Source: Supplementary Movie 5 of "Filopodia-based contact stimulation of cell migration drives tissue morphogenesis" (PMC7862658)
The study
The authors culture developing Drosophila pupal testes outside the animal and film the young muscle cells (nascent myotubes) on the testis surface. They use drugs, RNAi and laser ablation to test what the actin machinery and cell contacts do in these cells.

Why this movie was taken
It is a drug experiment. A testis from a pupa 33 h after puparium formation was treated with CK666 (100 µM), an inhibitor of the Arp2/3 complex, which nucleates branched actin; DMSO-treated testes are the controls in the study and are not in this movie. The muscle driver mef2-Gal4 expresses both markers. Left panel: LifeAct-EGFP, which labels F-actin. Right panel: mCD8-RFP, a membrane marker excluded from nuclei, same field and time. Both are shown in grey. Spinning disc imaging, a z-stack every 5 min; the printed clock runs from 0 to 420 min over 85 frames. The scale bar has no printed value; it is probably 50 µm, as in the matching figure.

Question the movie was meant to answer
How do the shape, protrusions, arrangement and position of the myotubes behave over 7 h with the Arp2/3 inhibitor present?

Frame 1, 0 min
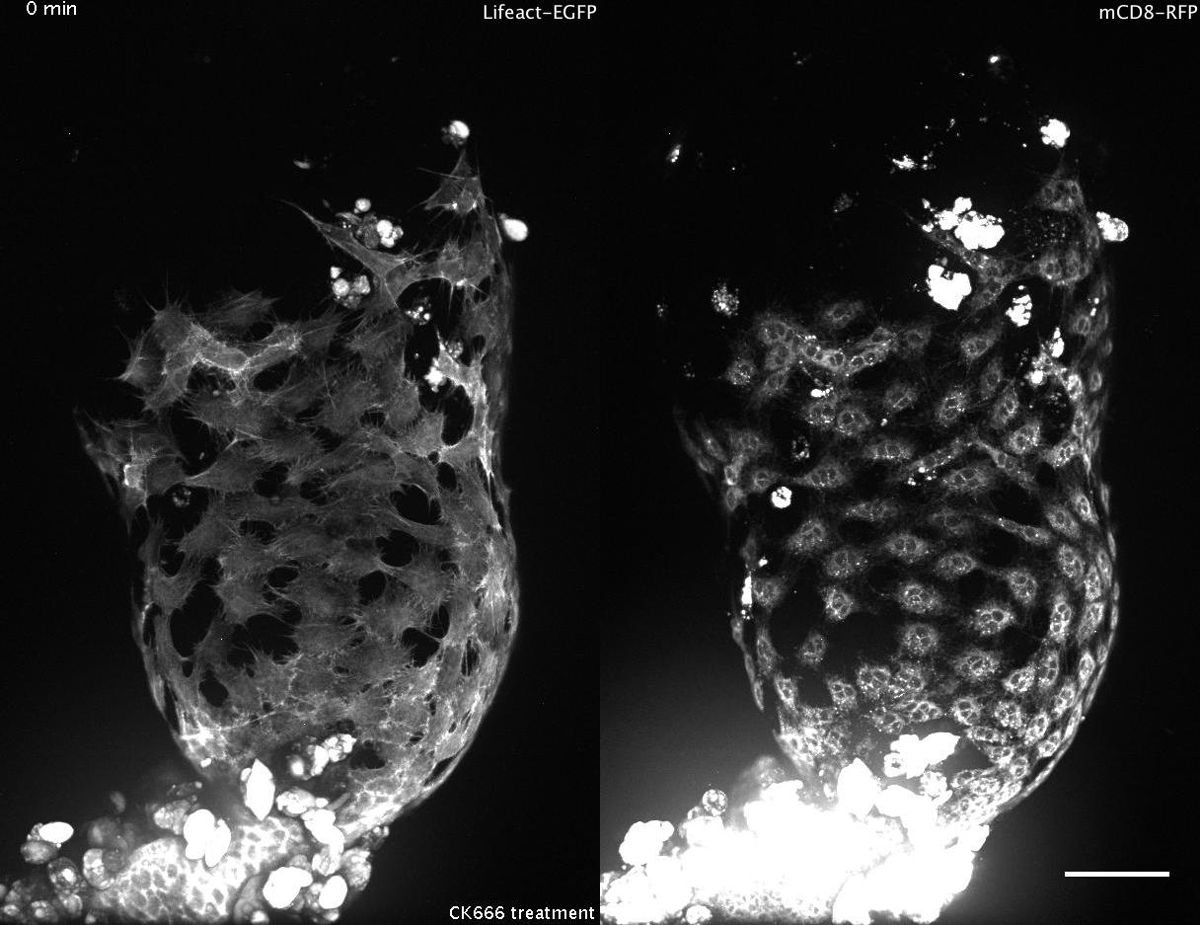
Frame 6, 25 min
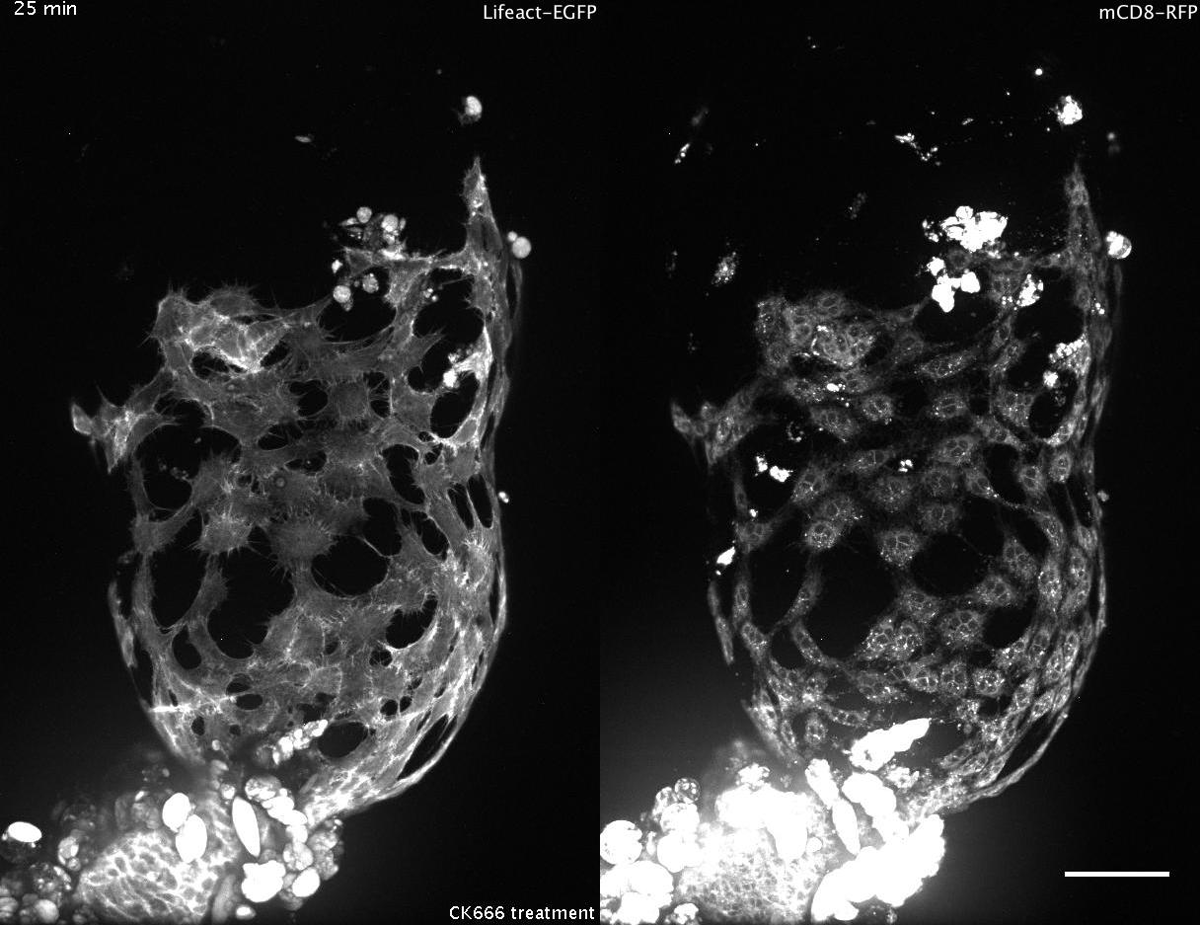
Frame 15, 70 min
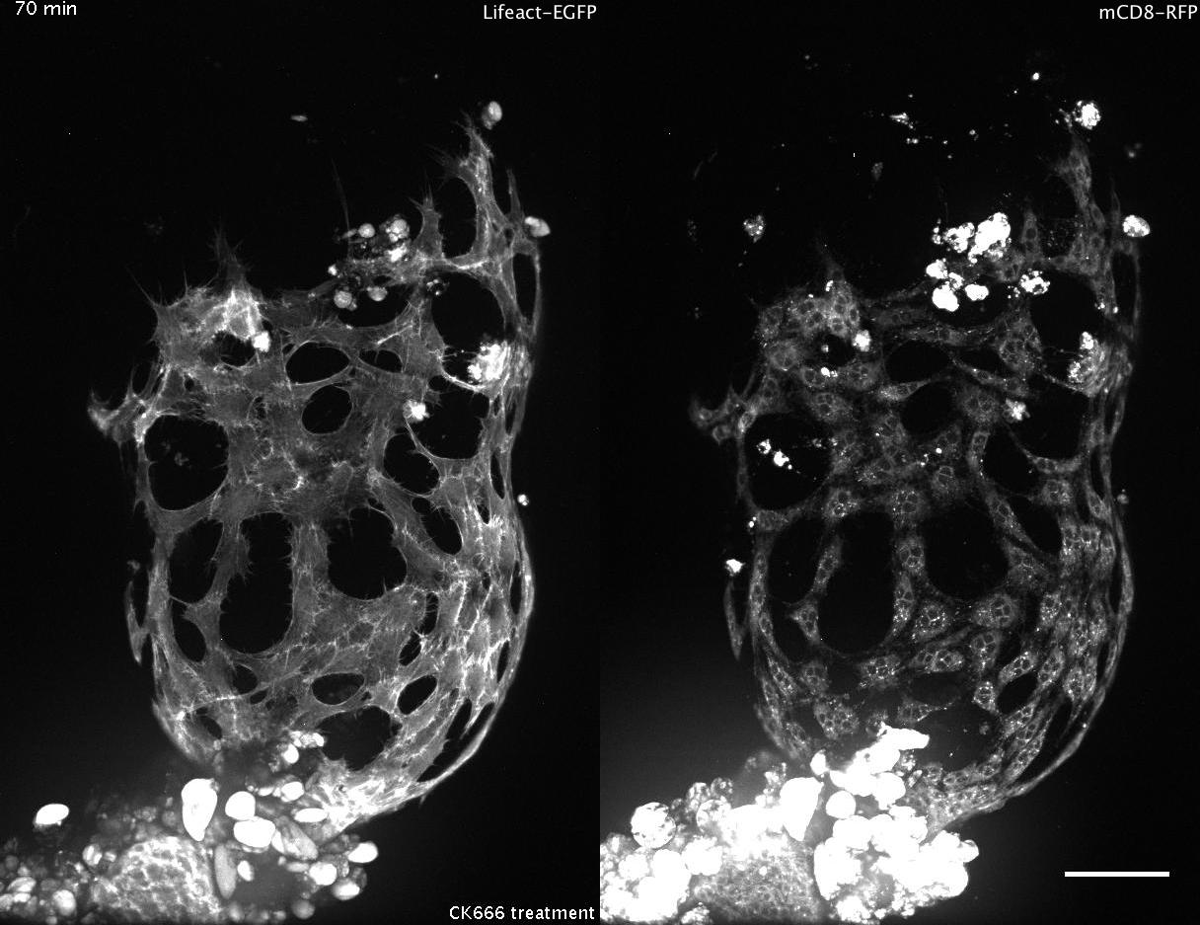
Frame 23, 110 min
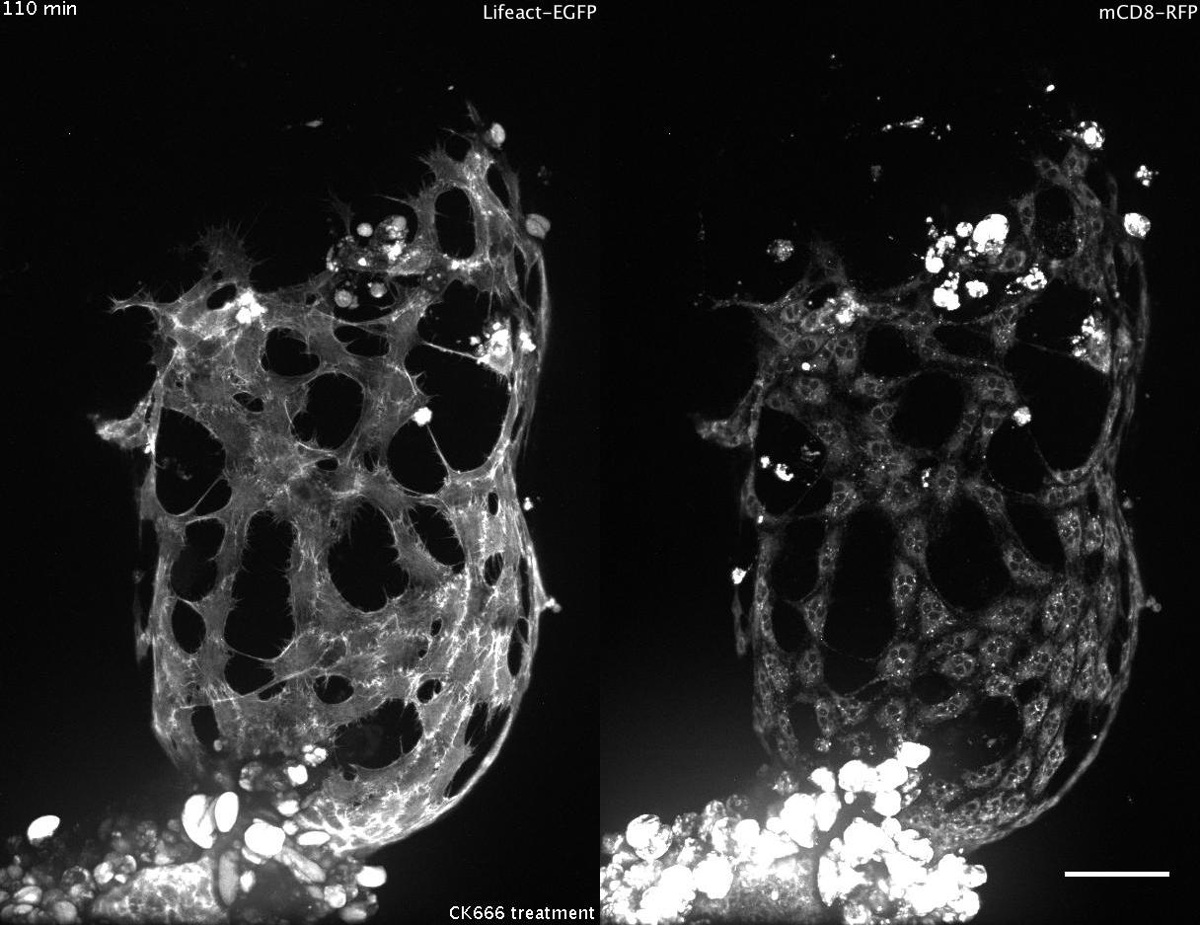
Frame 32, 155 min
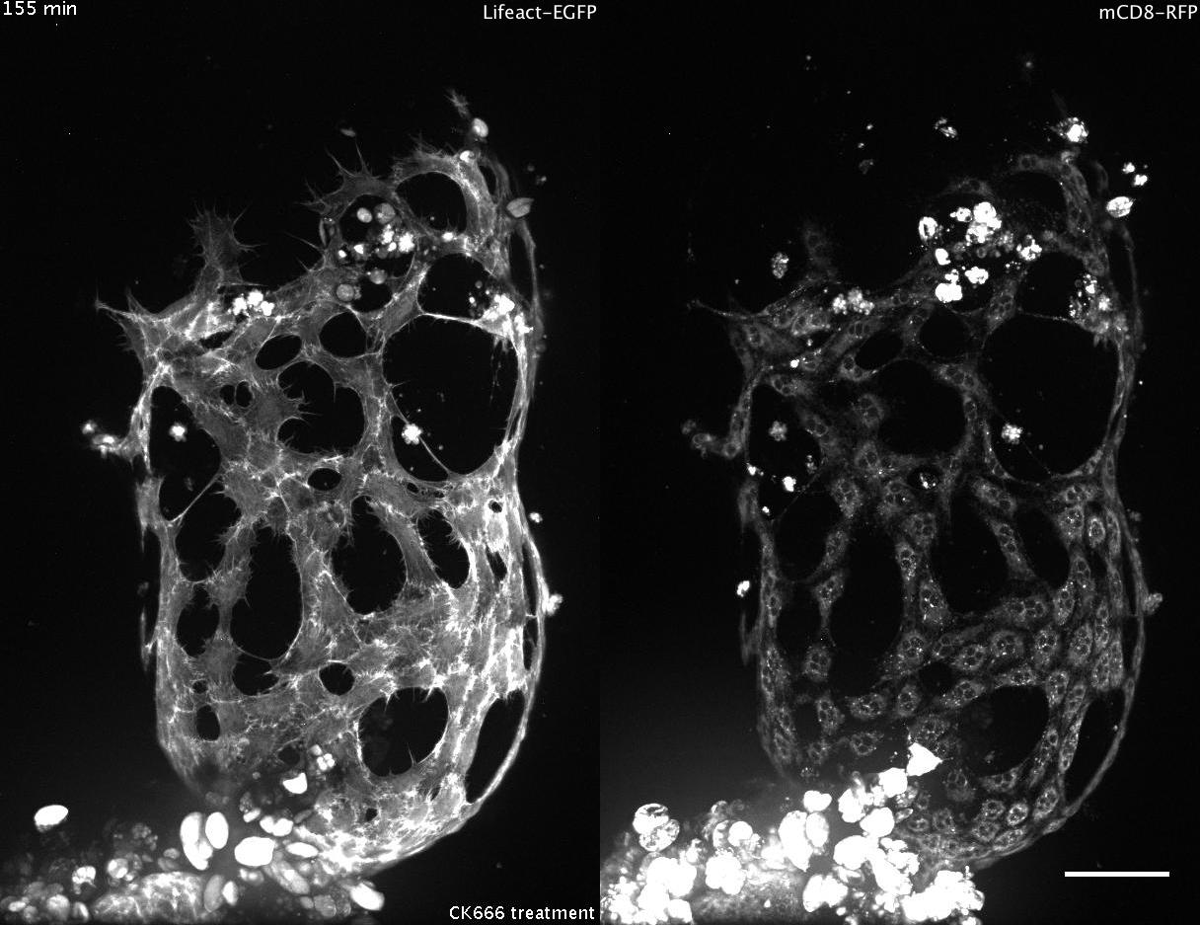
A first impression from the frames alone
Sheet-to-net transition starts within minutes, spreads from base to tip, then reaches a plateau. Frames: basal gaps widen by 10-25 min, tipward gaps open mainly at 50-110 min, the flank and front holes keep growing to about 210 min, and the net then barely changes. Inference: a simple loss of spreading would be expected to act everywhere at once. An ordered spread could reflect a mechanical relay (each opening shifts load onto the next cells), a cell-density or maturity gradient, or uneven drug entry. The plateau looks like a new balance of tension and attachment rather than progressive failure. The background comparison with slow Arp3 knockdown, where no such net formed, makes sudden imbalance a candidate cause.

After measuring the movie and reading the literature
Drug-treated muscle sheet opens holes, then holds steady
In the one fly testis filmed with an Arp2/3 blocker, the total area of gaps in the muscle-cell sheet grows about threefold over three hours and then holds steady, but the gaps do not open in a clear wave from base to tip.

The tests that would establish a cause cannot be run here: there is one CK666 testis, no matched DMSO or CK689 movie, no frames from before the drug, and no readout of tension or cell density. What follows describes 1 of 1 testis.

The first reader was right that the muscle sheet becomes a net early and that the total then stabilises. The sheet already has gaps at 0 min, about 15% of its area in four of six axial bands. Gap area grows fastest in the first 25 min, reaches 90% of its rise at 180 min and varies by 0.9% after 210 min. Mean gap size goes from 158 to 557 µm² by 210 min, taking the unlabelled bar as 50 µm; part of this is merging. Four thresholds agree on the rise.

The spread from base to tip is much weaker. The lower middle opens first (half-gain at 5-25 min), the extreme base is late (65-120 min) and tipward bands take 25-125 min. The median position of new openings does move tipward, which favours the reader. But individual holes show no significant order (25 tracks, rho -0.12, p=0.57), and 14 of 25 exist by 10 min, 4 of them tipward. The sheet also drifts tipward, and lower gaps later shrink while tipward ones grow, so the plateau is a steady total and not a frozen net.

Other movies set limits. The one clean wild-type panel falls from 4.5% to 0.2% after a small rise, and arp3 RNAi falls from 5.7% to 1.2%, but other wild-type testes keep sizeable gaps. Rok or myosin inhibition enlarges a net in 3 of 3 panels, so a net does not by itself indicate excess contraction.

The paper shows this testis in Fig. 2c yet calls the morphology not strongly affected. Its Fig. 7h plots gap size: DMSO alone rises from about 185 to about 315 µm² and levels off; CK666 is not plotted. This testis is about twice the DMSO curve, with different segmentation.

My best reading, an inference at about 45%, is that gaps coarsen because opening outruns refilling while cells keep pulling and moving; their order reflects starting gaps, tipward movement and later refilling. Against it, refilling clearly continues: 12 of 25 tracks end below half their maximum. Arp2/3-driven protrusions close gaps in endothelium. A relay, uneven drug entry and a tension-attachment balance remain untested. The decisive test is gap size by position in several CK666, DMSO and CK689 testes filmed from before drug addition.

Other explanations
These are not mutually exclusive.
1. Mechanical relay (about 10%). For: median position of new opening moves tipward; some bridges thin to threads. Against: separate holes grow at 0-10 min, no significant per-hole order, extreme base late. Untested by cutting.
2. Cell-density or maturity gradient (about 40%; a component of the best explanation). For: patchy starting gaps, later compaction low in the sheet. Against: the extreme base, which looks the most crowded, still gets a large late hole. Density not measured.
3. Uneven drug entry (about 5-10%). Against: tipward and basal bands both gain by 25 min and the sheet lies on the testis surface. The time of drug addition relative to 0 min was not found in the Methods passages read.
4. Culture, mounting, DMSO or testis variation (about 25% as main cause). For: DMSO gaps grow and level off; wild-type and SMIFH2 testes start with large gaps. Against: CK666 is about twice the DMSO curve, in one testis.
5. Off-target drug effect (about 15%). For: arp3 RNAi differs. Against: RNAi is slow and may be incomplete.
6. Plateau as a new tension-attachment balance: untested. Opening balanced by refilling fits as well.
7. Sudden imbalance giving excess contractility: untested. Rok or myosin inhibition also opens nets, so a net alone does not show raised tension.

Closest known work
Nearest: PMC7862658 (source, opened): same testis in Fig. 2c, and in Fig. 7h the same kind of curve, rising slowly and levelling in DMSO and rising strongly with Y-27632. Left as new: only the CK666 gap-area curve for one testis and its patchy spatial order.
PMC5769643 (opened, passages): holes in the adult testis muscle sheath after cad-N, arm and sqh knockdown. Same tissue and gap outcome; no Arp2/3 drug and no opening order in the passages read.
PMC7815704 (opened, passages; review): Arp2/3-driven junction-associated lamellipodia close endothelial gaps. Same principle of gap repair; different cells, and testis myotubes largely lack lamellipodia.
PMC5738342 (opened, passages): CK666 blocks these protrusions and slows endothelial migration, with inactive CK689 as control. Same drug; no spatial spread of holes in the passages read.
PMC13469578 (abstract only): model of spontaneous hole formation in MDCK monolayers; no Arp2/3 drug.
PMC3890345 (Arp2/3 and monolayer integrity) was not available to open.

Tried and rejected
Strict base-to-tip wave: rejected, the extreme base is late and the earliest band is the lower middle. Per-hole onset against position: no significant trend, but n=25, tracks break at mergers and power is low. Segmentation artefact: four threshold schemes agree on the rise. Frozen or repeated frames: none.

Weak measurements: the htl wild-type panel includes empty space ahead of the sheet; the nuclear-EGFP wild-type panel scores dim tissue as holes late (9.6%, up to 13.3%, ending 10.1%); the clean mef2 panel rises from 4.5% to 6.0% at 110-125 min before falling to 0.2%; arp3 overlays include a few regions outside the sheet; SMIFH2 (13.9% to 8.3%) loses meaning as the sheet breaks up. Movie 21 overlays take in background at the outline and the blebbistatin panel misses dim holes, so those curves are qualitative. Movie 2 rotates its view and was judged by eye; sizeable gaps remain late in it.

